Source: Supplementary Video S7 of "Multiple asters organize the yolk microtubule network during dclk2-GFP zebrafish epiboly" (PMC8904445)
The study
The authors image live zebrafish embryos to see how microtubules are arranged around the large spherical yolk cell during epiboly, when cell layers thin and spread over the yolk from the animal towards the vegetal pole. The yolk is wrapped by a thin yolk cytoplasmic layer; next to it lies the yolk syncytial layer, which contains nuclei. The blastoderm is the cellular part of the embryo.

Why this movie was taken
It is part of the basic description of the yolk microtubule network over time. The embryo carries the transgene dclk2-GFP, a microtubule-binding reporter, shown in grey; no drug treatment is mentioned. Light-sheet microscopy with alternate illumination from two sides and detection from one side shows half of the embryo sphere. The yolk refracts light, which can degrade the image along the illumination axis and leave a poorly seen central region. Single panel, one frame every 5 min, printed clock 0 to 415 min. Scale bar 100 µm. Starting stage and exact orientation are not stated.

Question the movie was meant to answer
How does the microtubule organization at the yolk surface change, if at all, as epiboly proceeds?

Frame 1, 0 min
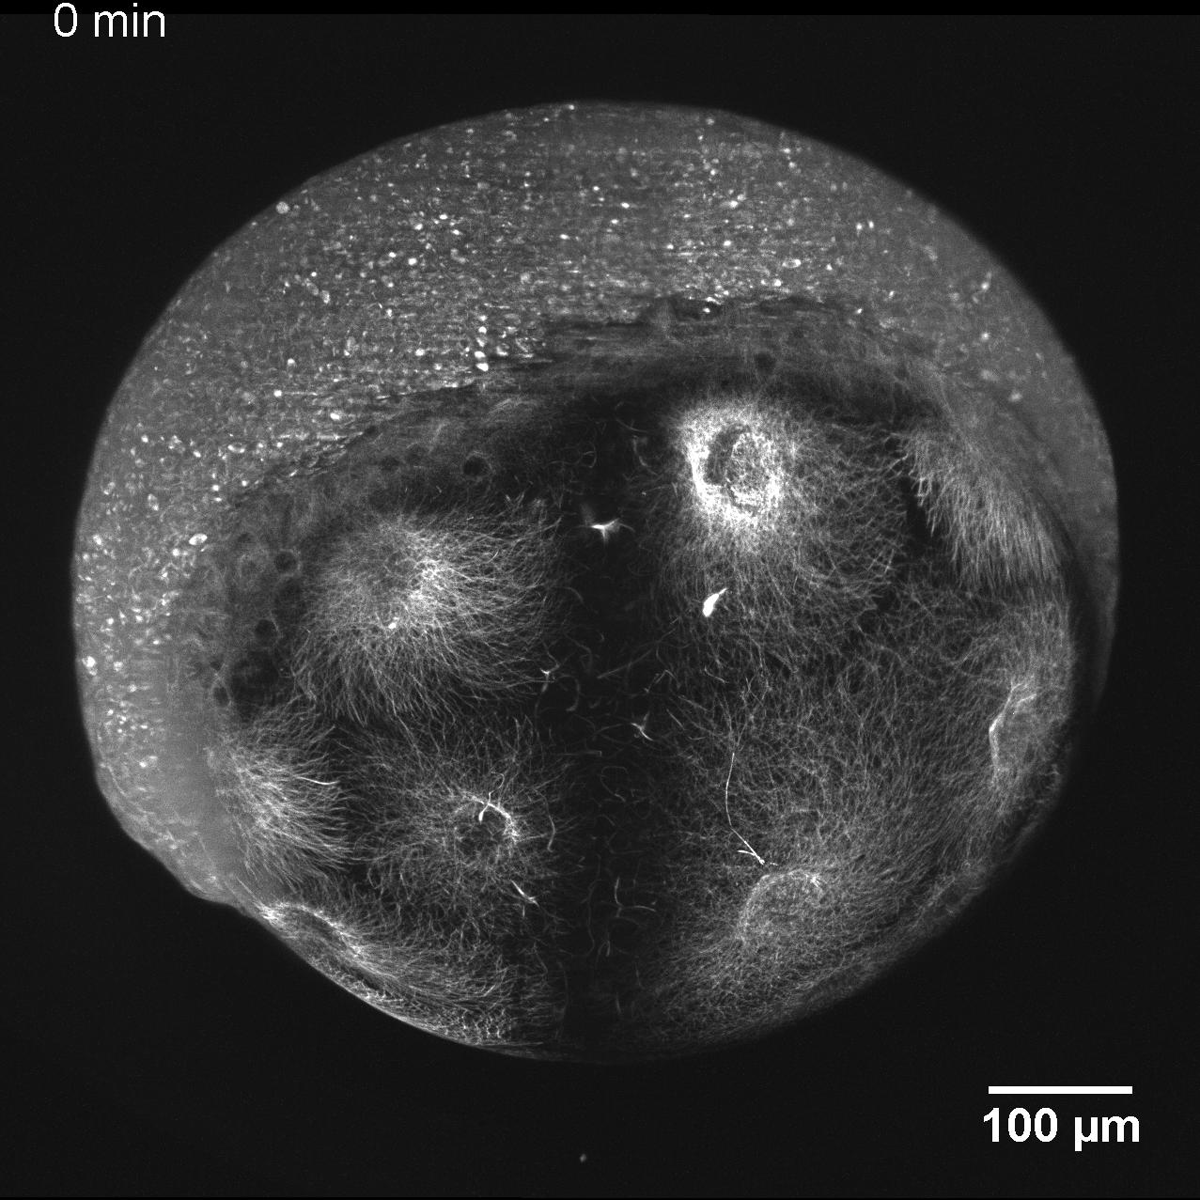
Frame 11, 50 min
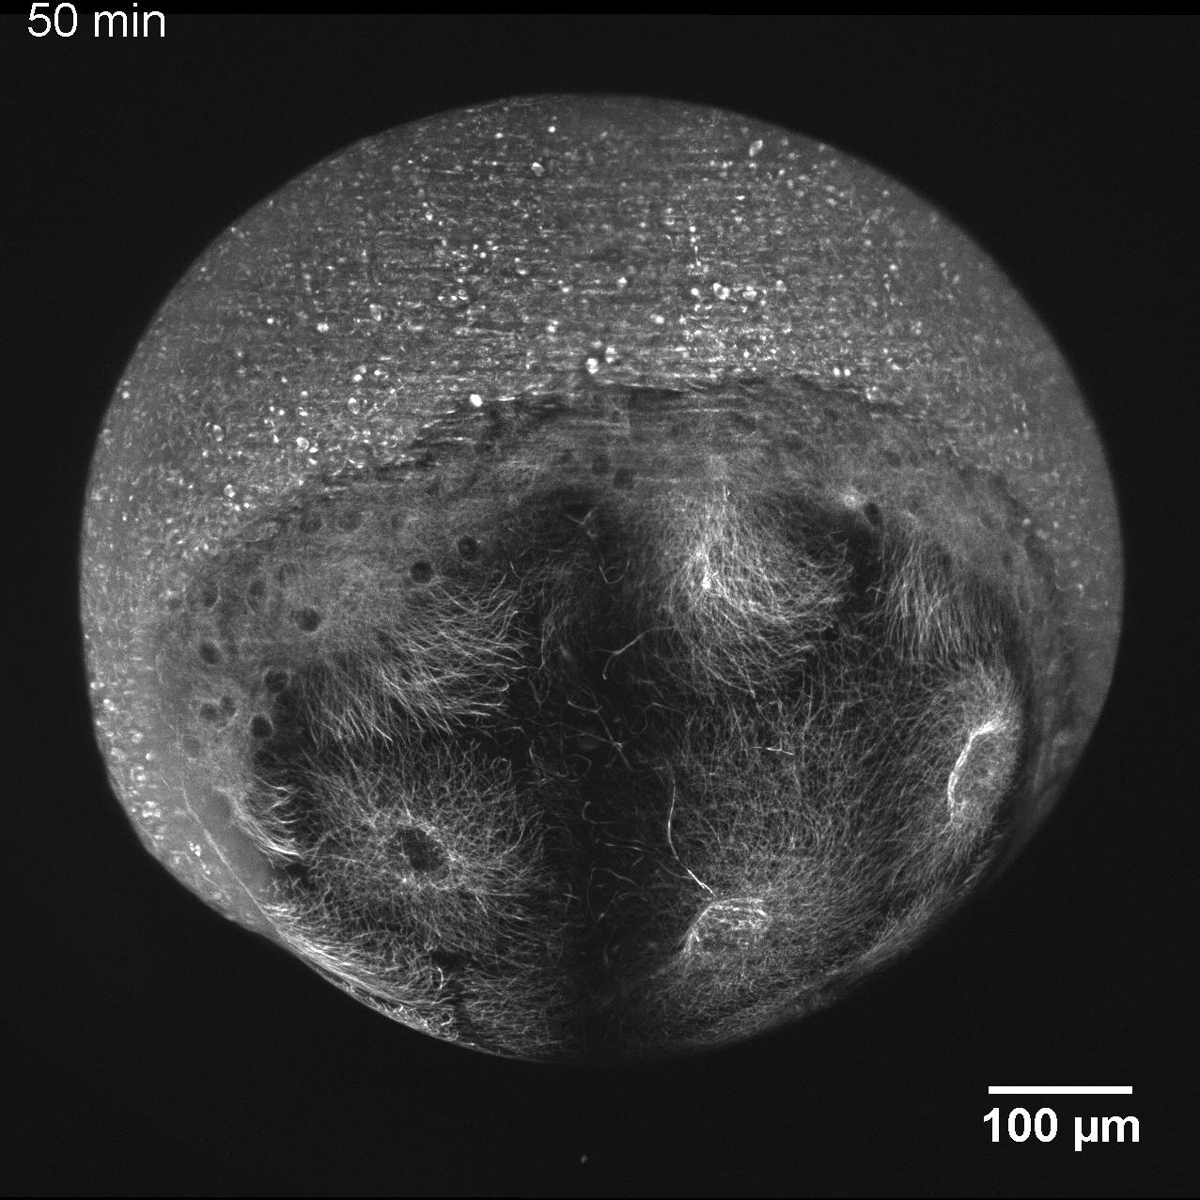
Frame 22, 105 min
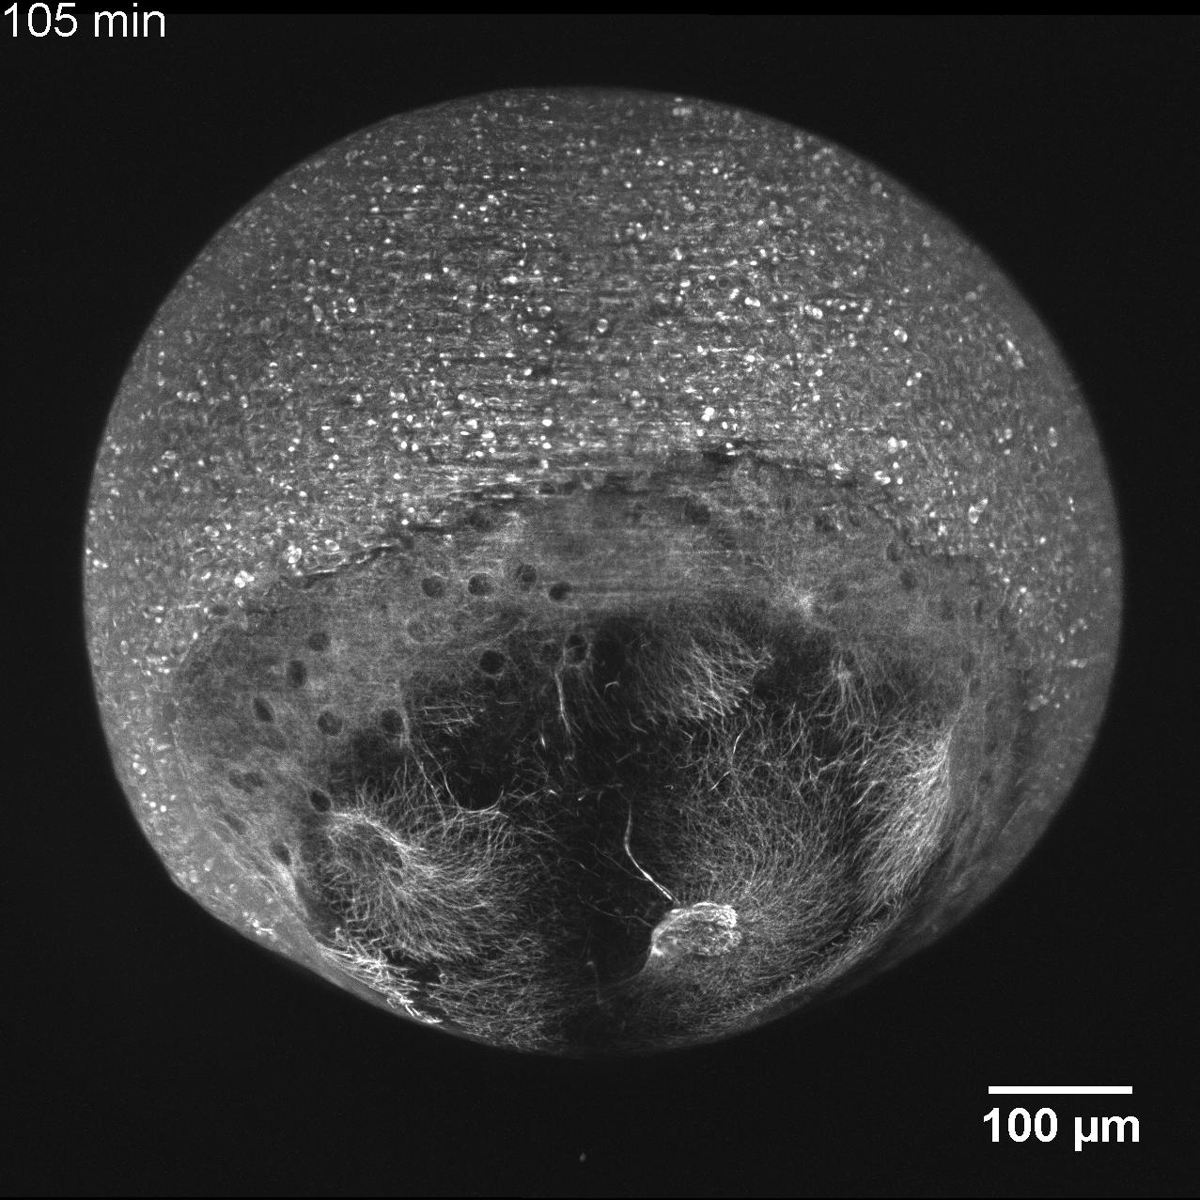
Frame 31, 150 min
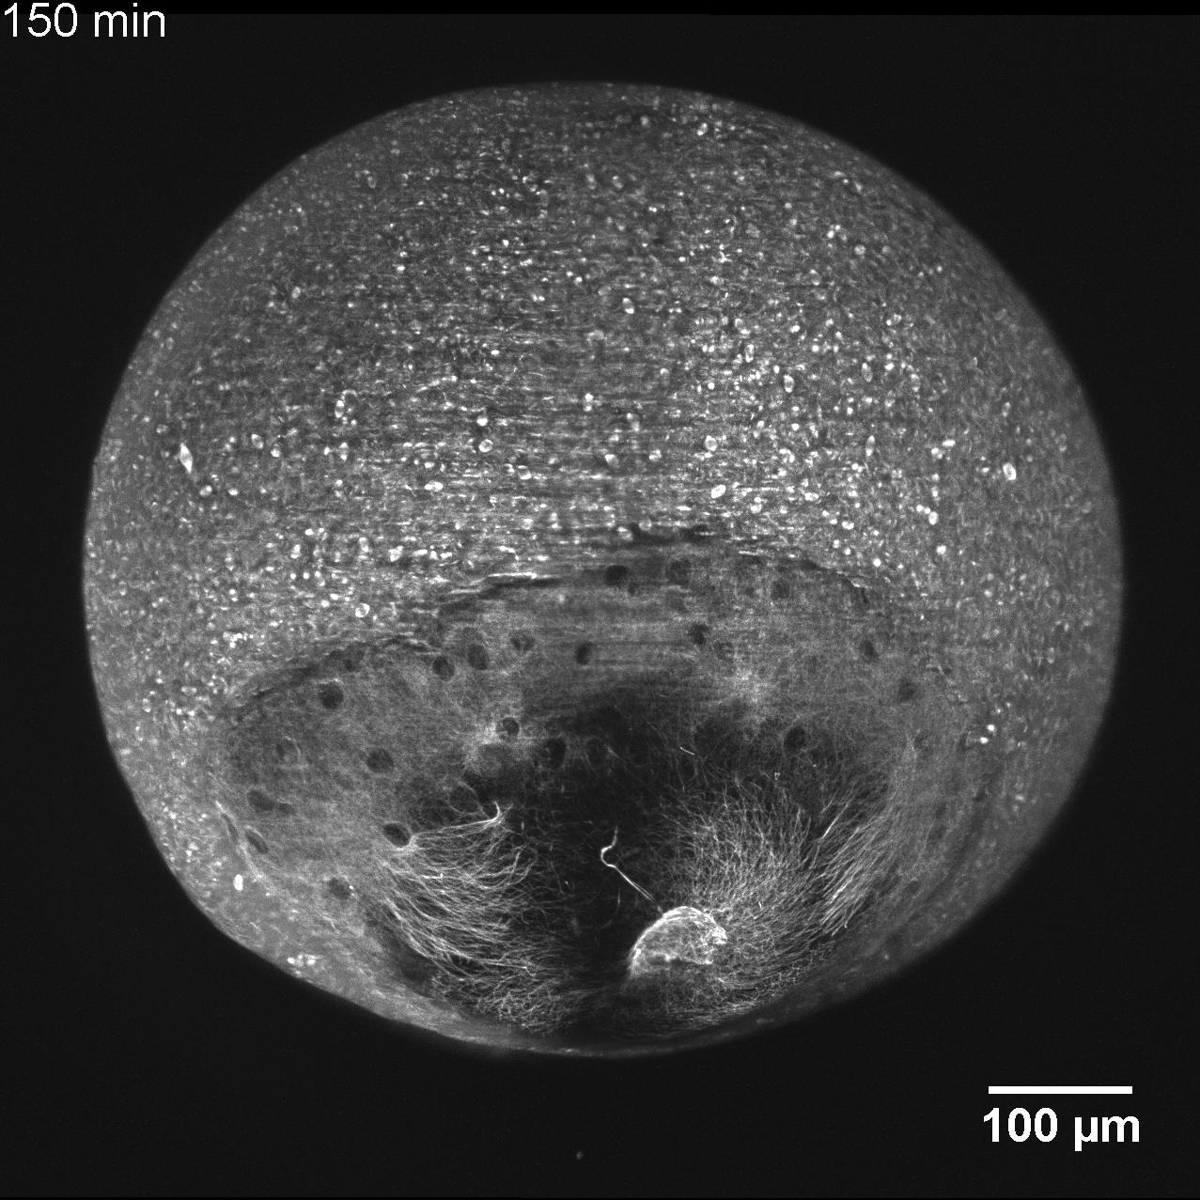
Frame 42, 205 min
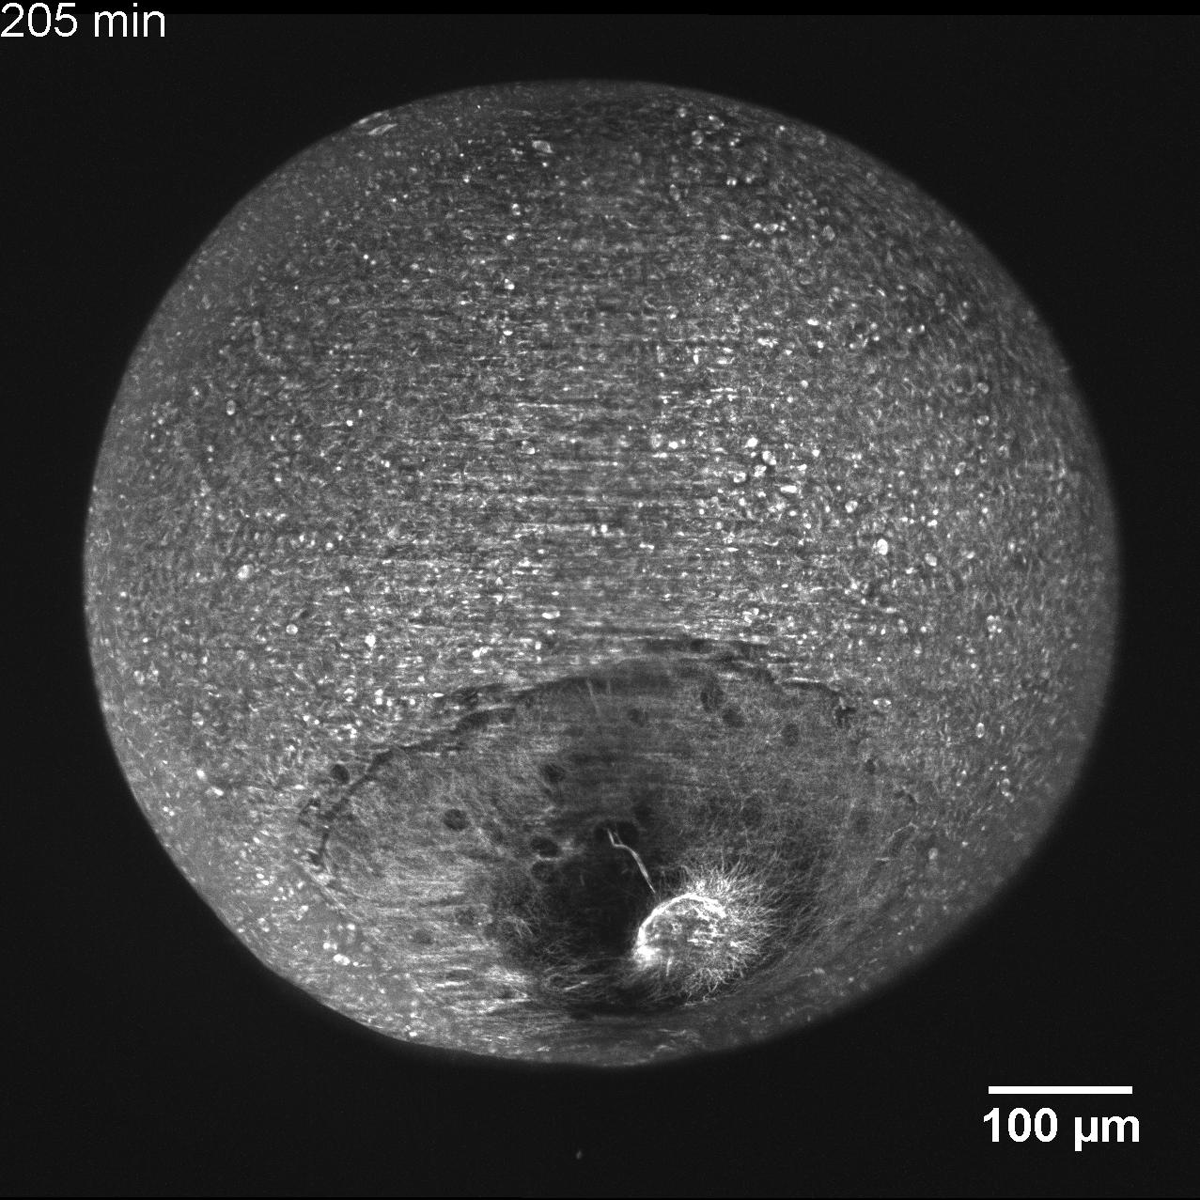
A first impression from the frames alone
The yolk surface carries several large asters, many far from any visible YSL nucleus, instead of one animal-vegetal array. Seen: at 0 min several radial arrays, some around a hollow core, share the yolk surface. About half lie more than 100 µm from any visible YSL nucleus, and the most vegetal one keeps a corona until about 220-225 min. Known: the classical picture is a longitudinal yolk array associated with outer YSL nuclei. Inference: yolk cytoplasm can organize microtubules at several sites without a nucleus, through motors, surface pits, acentrosomal nucleation or bundling by the reporter. Because dclk2-GFP is a doublecortin-family binder, the asters may depend partly on the reporter.

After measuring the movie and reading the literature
Multiple yolk asters: real, reporter-linked, already published
The fish yolk in this movie really does carry several star-shaped microtubule arrays, most of them far from any visible nucleus, but this is the headline result of the source paper, which found such stars only in embryos with extra doublecortin-type protein or a microtubule-stabilising drug.

What this movie cannot test comes first. It has one channel, one embryo and no reporter-free control, so it shows neither the cause of the asters nor whether their cores lack nuclei.

What it shows is clear by eye. At 0 min eight candidate radial arrays share the exposed yolk, at least four with a core or rim. Five of eight lie more than 100 µm along the sphere from any nucleus I could mark, the most vegetal about 410 µm away. These are upper bounds, since some nuclei are hard to see. The radial measure supports most arrays, not all: six of eight are clearly above matched yolk controls at 40-90 µm, the vegetal one is borderline and the bright upper-right ring fails; at 30-60 µm only five of eight pass. The vegetal aster stays bright with visible fibres to 220-230 min and merges with the advancing syncytial layer by 245-250 min, although its radial score already drops after about 200 min. The dark vertical strip is a known light-sheet blind zone.

Five of five other movies opened show asters, but all carry dclk2-GFP, so they show repetition, not independence from the reporter.

The source paper supplies the missing tests, and its title announces the finding. Beta-tubulin antibody marks asters in the transgenic embryos and the authors saw none in 15 wild types. I looked at those images: some show little yolk, fibres are barely resolved and two or three have diffuse bright spots, so this negative is good but not perfect. Stronger support is induction in wild type by dclk2-gfp or DCX-gfp mRNA, or by Taxol. The core shown is DAPI-negative, and cores collect EB3 and gamma-tubulin. Nocodazole disrupts nucleus-associated arrays but leaves asters. The best reading is non-centrosomal microtubule centres that depend on excess doublecortin-domain protein. The authors call the phenotype 'unnatural' and 'artifactual'.

The first reader was right on the pixels and on the suspected reporter effect. The wider inference, that yolk cytoplasm does this on its own, is not supported for untreated wild types. Another laboratory's EMTB-3XGFP embryos are described with a normal array.

The paper also appears to plot this material: Fig 1F looks like this embryo at 60-75 min and Fig S6A like its left-middle aster. Still open are whether stabilisation or nucleation comes first, and whether any core holds a centriole. A fibre tail on one aster is a single, untested case. The finding is real, largely explained and already published.

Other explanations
1. Natural yolk organisation not caused by the reporter: about 8%. For: endogenous tubulin is in the structures; wild-type images in Fig 2A are coarse. Against: none reported in 15 wild types or 15 DMSO controls; EMTB-3XGFP and alpha-tubulin antibody in another lab are described as a normal array, no asters found in the passages read.
2. Hidden nucleus or centrosome in some cores: about 10%. For: one-channel movie cannot exclude it. Against: DAPI-negative core (one aster at high zoom); core diameters 44-56 µm in the paper, far larger than the YSL nuclei seen here.
3. Optical or projection artefact: under 1%. Seen by light sheet, confocal, bright field and antibody.
4. Membrane pits come first and gather microtubules: about 10% as primary cause. For: invaginations at asters (Fig 1E). Against: in S5 (one aster) a dense disorganised patch precedes the hollow core.
Rivals 1, 2 and 4 are not mutually exclusive.

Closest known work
PMC8904445 (opened): the source and nearest paper; same structure, same transgene, apparently same embryo. Nothing in the finding is left as new.
PMC12912265 (opened at passages): EMTB-3XGFP and alpha-tubulin in wild-type and camsap2a-mutant yolk; normal array described; different reporter and question.
PMC12132318 (opened at passages): dachsous mutants with bundled yolk microtubules and bare patches (12.7% of yolk area versus 0.6%); similar gaps and bundles, no asters found in the passages.
PMC10284390 (search result only): asters in maturing zebrafish oocytes; different stage.
PMC12516129 (search result only): centrosome-independent asters in frog egg extract; cell-free.

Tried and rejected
An automatic dark-disc detector mostly marked the outline and scale bar and found one clear YSL nucleus; it was dropped and nuclei were marked by hand. The fixed-centre radial test separated only 4 of 8 arrays from control. Repeating it with a centre search and matched controls separated 6 clearly plus D marginally at 40-90 µm, and 5 of 8 at 30-60 µm. Core tracking of D after 240 min was discarded because it follows merged YSL signal.

